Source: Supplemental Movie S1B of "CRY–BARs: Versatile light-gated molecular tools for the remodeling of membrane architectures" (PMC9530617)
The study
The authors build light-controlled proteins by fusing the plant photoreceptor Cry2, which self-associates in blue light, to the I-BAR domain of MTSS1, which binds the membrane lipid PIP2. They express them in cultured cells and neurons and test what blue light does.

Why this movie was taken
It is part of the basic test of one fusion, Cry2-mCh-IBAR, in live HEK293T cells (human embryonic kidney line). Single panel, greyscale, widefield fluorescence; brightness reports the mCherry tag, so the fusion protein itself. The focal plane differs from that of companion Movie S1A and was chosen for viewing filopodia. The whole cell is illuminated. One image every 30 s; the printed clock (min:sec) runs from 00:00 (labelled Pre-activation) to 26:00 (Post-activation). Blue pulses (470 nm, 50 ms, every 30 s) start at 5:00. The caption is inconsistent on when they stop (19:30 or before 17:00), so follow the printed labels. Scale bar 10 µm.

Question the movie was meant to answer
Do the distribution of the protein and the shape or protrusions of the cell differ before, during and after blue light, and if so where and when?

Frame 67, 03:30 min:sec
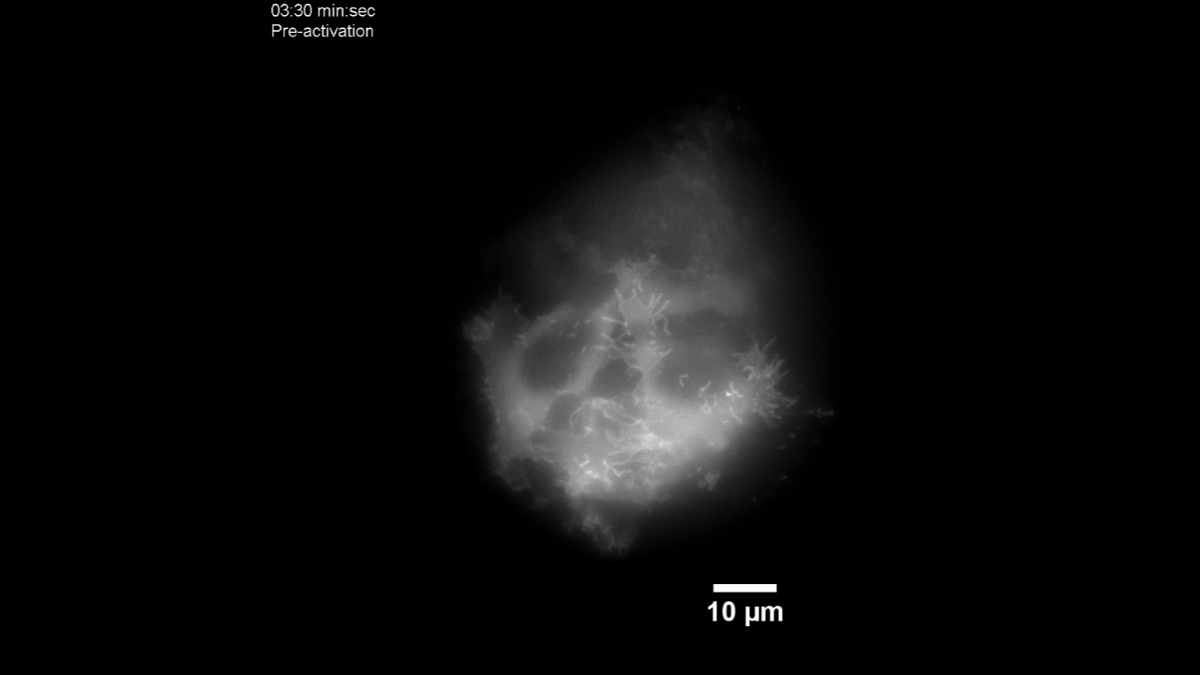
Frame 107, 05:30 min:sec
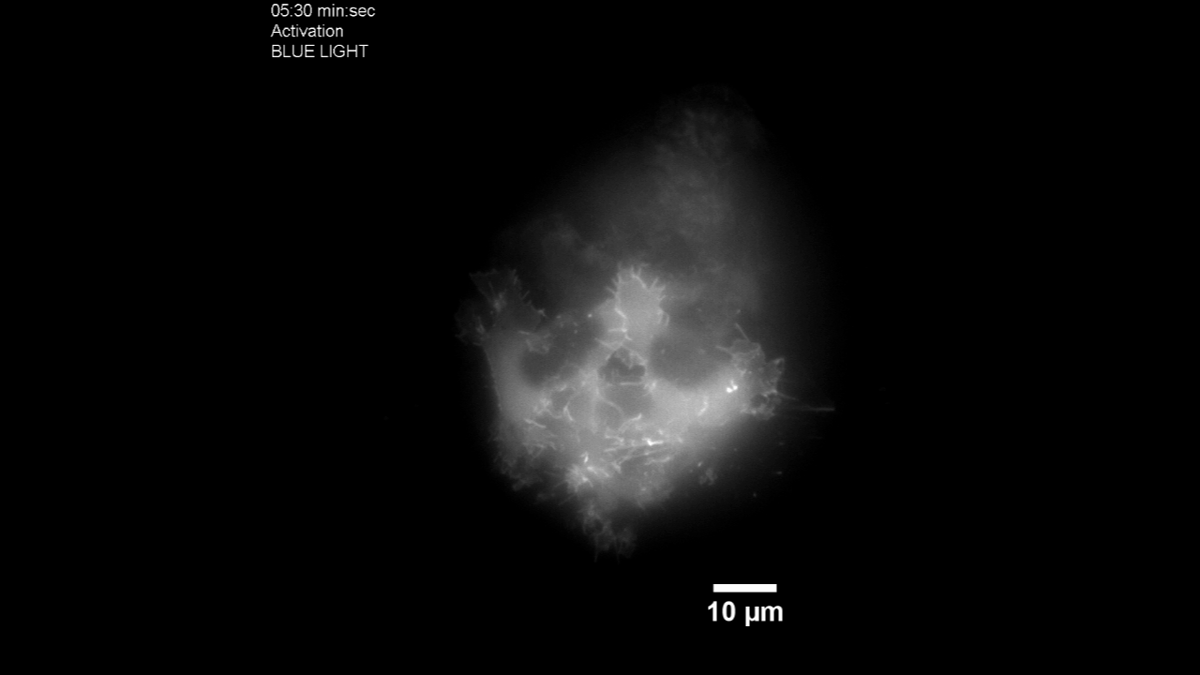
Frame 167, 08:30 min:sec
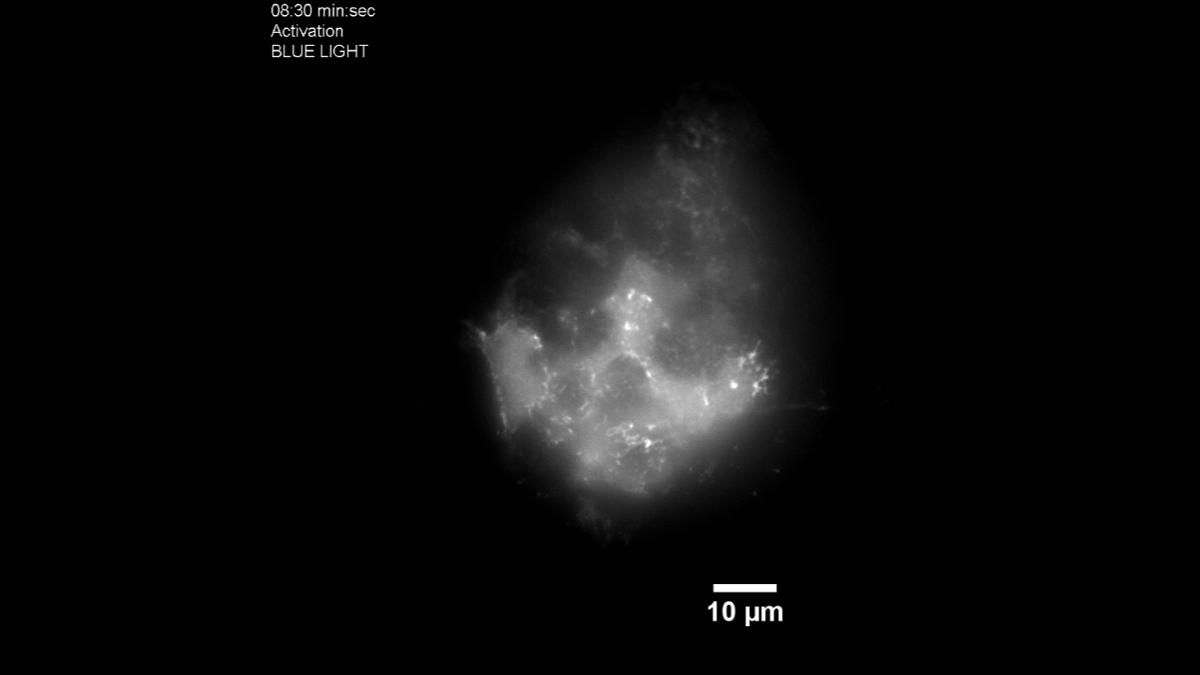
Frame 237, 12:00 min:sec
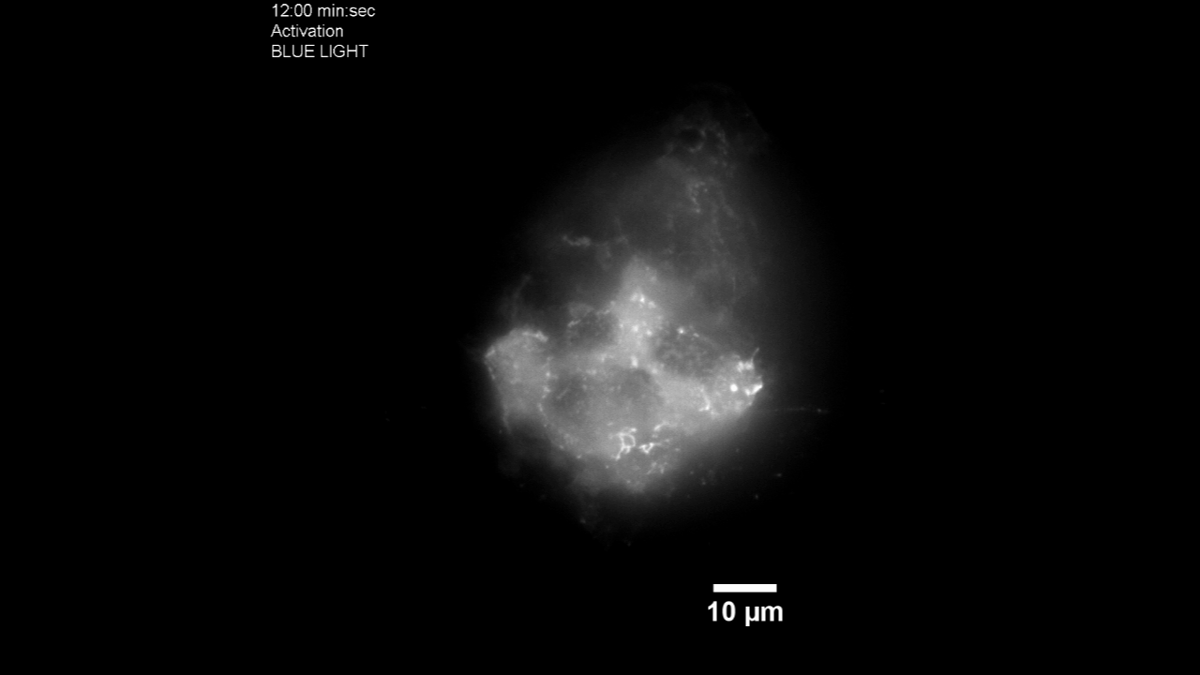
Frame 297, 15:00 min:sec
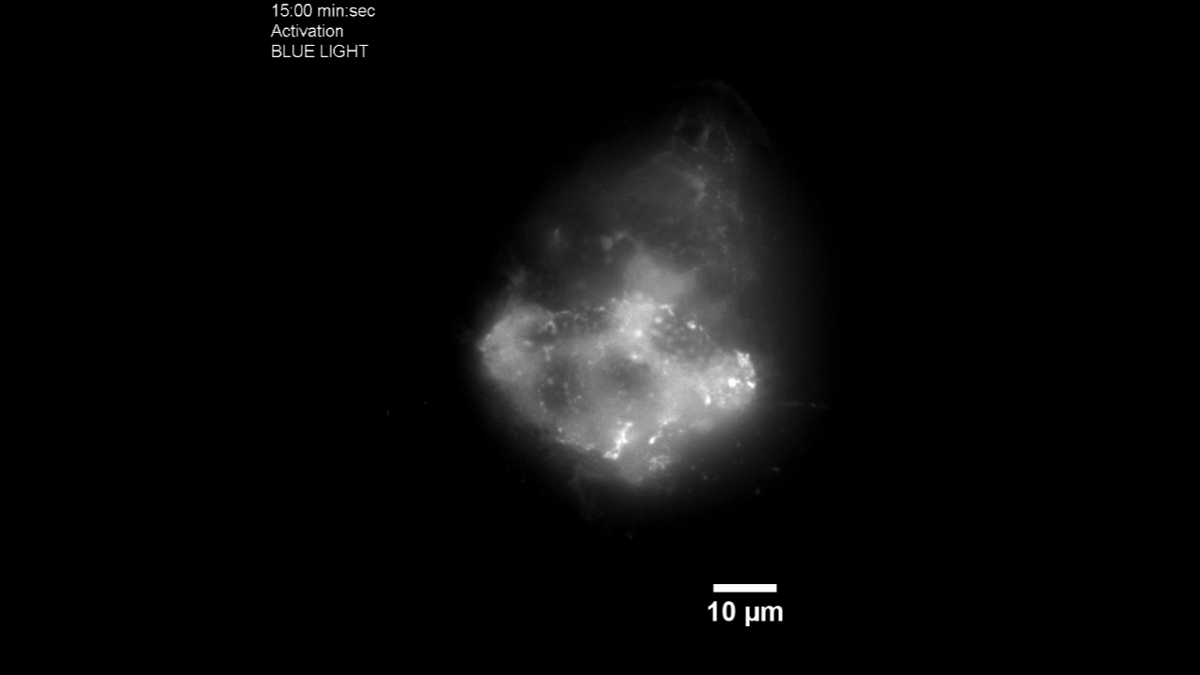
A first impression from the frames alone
Clustering a membrane-protruding domain is accompanied by loss of protrusions. Frames: after 05:30 smooth spikes bead and shorten, and the thin margins draw in until about 15:30. Known: I-BAR domains favour outward curvature, so light-driven clustering might be expected to add filopodia. Inference: Cry2 oligomers may jam I-BAR dimers into a geometry that no longer fits a tube, sequester PIP2 from actin regulators, or strip actin from protrusions. The sign of the response is the surprise. One field with no unlit control cannot prove the cause.

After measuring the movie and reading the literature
Light-clustered protein makes cell spikes bead and retract
When blue light clusters one membrane-binding fusion protein in human cells, the cells' thin spikes bead up and pull back and their edges shrink, with partial regrowth later; the source paper already reports this.

Tests that are missing come first. No unlit, time-matched movie of this fusion exists in the set, no membrane dye was used, and nothing in the paper removes ezrin or PIP2 binding. The Cry2-mCh control is in the paper's figures, not in a movie I measured.

Before blue light the single cell group in S1B carries smooth spikes at the right and a thin fringe at lower left and bottom. At the first lit images the fusion gathers into beads: bead-like maxima go from 77 at 5:00 to 106 at 5:30 and 144 at 6:00, against 64-93 in focused dark frames. Over the next ten minutes spikes shorten and the fringe draws in: right ridge length 229 to 128 px, lower-left 371 to 269 px after a brief rise, lower-left reach in by about 3.7 um. Steady brightness and in-focus attached dots speak against bleaching or defocus to 15:30. The observation stands. Against a simple story, spikes were already declining before light, area turns up at about 16 min with the light label still on, the right spikes do not return, and one fibre beads without withdrawing.

In S1A both of two clusters are steady before light and lose about 10% of area after it, but only one regains area in the dark. In S5, the one region filmed, actin spikes shorten with the fusion, so loss of label alone is unlikely; there is no dark baseline. S2 agrees by eye. S4 shows beading but gives no clean area, and S3 is not testable.

The paper reports the effect: captions say 'filopodial clustering and retraction', 51 of 51 cells; Fig 4B plots it in six cells, with Cry2-mCh not retracting. The same figures set a limit. The sister fusion IBAR-Cry2-mCh clusters without significant area loss and first gains visible protrusions. So clustering an I-BAR does not in general retract cells; I claim it only for Cry2-mCh-IBAR in HEK293T cells.

The mechanism is unproven. Ezrin co-clusters with the fusion, which suits the authors' linkage idea and the reader's PIP2 idea, but is correlation. Jamming and actin stripping are open. I-BAR filopodia are known to depend on actin, and I-BAR domains alone usually make stable protrusions, so the sign is a fair surprise. It is nonetheless published in the source paper, and of low interest as a discovery.

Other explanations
1. Blue-light damage or spontaneous retraction: 0.05. For: drift before light in S1B; no unlit time-matched control of this fusion. Against: 2 of 2 S1A clusters steady before light; Cry2-mCh does not retract (Figs 4B, 9B); the WH2 panel is flat (59894 to 58573 px, -2%), though that fusion is cytosolic and built in another order, so it is a weak control.
2. Label leaves, protrusions stay: 0.07 as main cause. Against: actin-GFP spikes are lost too in S5 (1 region). For: no membrane dye; a beaded fibre persists.
3. Focus shift as cells thicken: 0.05 as main cause to 15:30, a likely contributor afterwards. Against: dots stay in focus; S1A in another plane also shrinks. For: late haze, failed recovery at the right.
Routes, if the effect is real (ezrin/PIP2 0.45 above): 4. I-BAR dimers jammed into a geometry that does not fit a tube: 0.2; fits beading and the difference between the two fusion orders, but untested. 5. Actin stripped out, leaving tubes that collapse: 0.15; clusters and actin separate (Fig 9A), but S5 shows no empty fusion tube at 30 s resolution. 6. Some other route: 0.2.

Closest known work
NEAREST, opened: PMC9530617 (the source): same movie, same effect, Cry2-mCh control, similar mechanism. Nothing of the main observation is left as new; only the fine order of beading then shortening is not stated there in the text I read.
PMC2682576 (passages opened): IRSp53 I-BAR filopodia in B16F1 cells; actin withdrawal leaves stationary or retracting filopodia, and high latrunculin retracts all. Same: actin support is needed. Different: no induced clustering.
PMC6385187 (passages opened): I-BAR domains alone, MIM included, make non-dynamic long-lived protrusions, attributed to stable oligomers. Different: oligomers stabilise there, light-forced clusters accompany retraction here.
PMC4634128 (abstract only): I-BAR phase-separates along tubes, a possible basis for beads.
PMC5482817 (abstract only): CRY2 clustering tool.
IRSp53 I-BAR light tool (Jones et al.): cited in the source introduction, not opened.

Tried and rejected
Fixed-threshold area in S1B is dominated by haze. An opening-based protrusion score gave no consistent fall (S1A cluster A noisy, S5 mixed) and is not used. S4 left-panel area falls before light (47030 to 40630 px), then only 40630 to 38388 px in light: not a measured repeat, though its texture contrast rises 0.073 to 0.121. S4 middle panel (IBAR-Cry2-mCh): contrast 0.043 to 0.118 and back to about 0.065, while area keeps falling in the dark (60268 to about 57600 px), so clustering reverses but area does not. S3: lit boxes brighten or hold, then lose area; unlit U2 also loses area, U1 less, and one unlit box was off the cell: retraction not separable. Literature searches found nothing closer than the source.

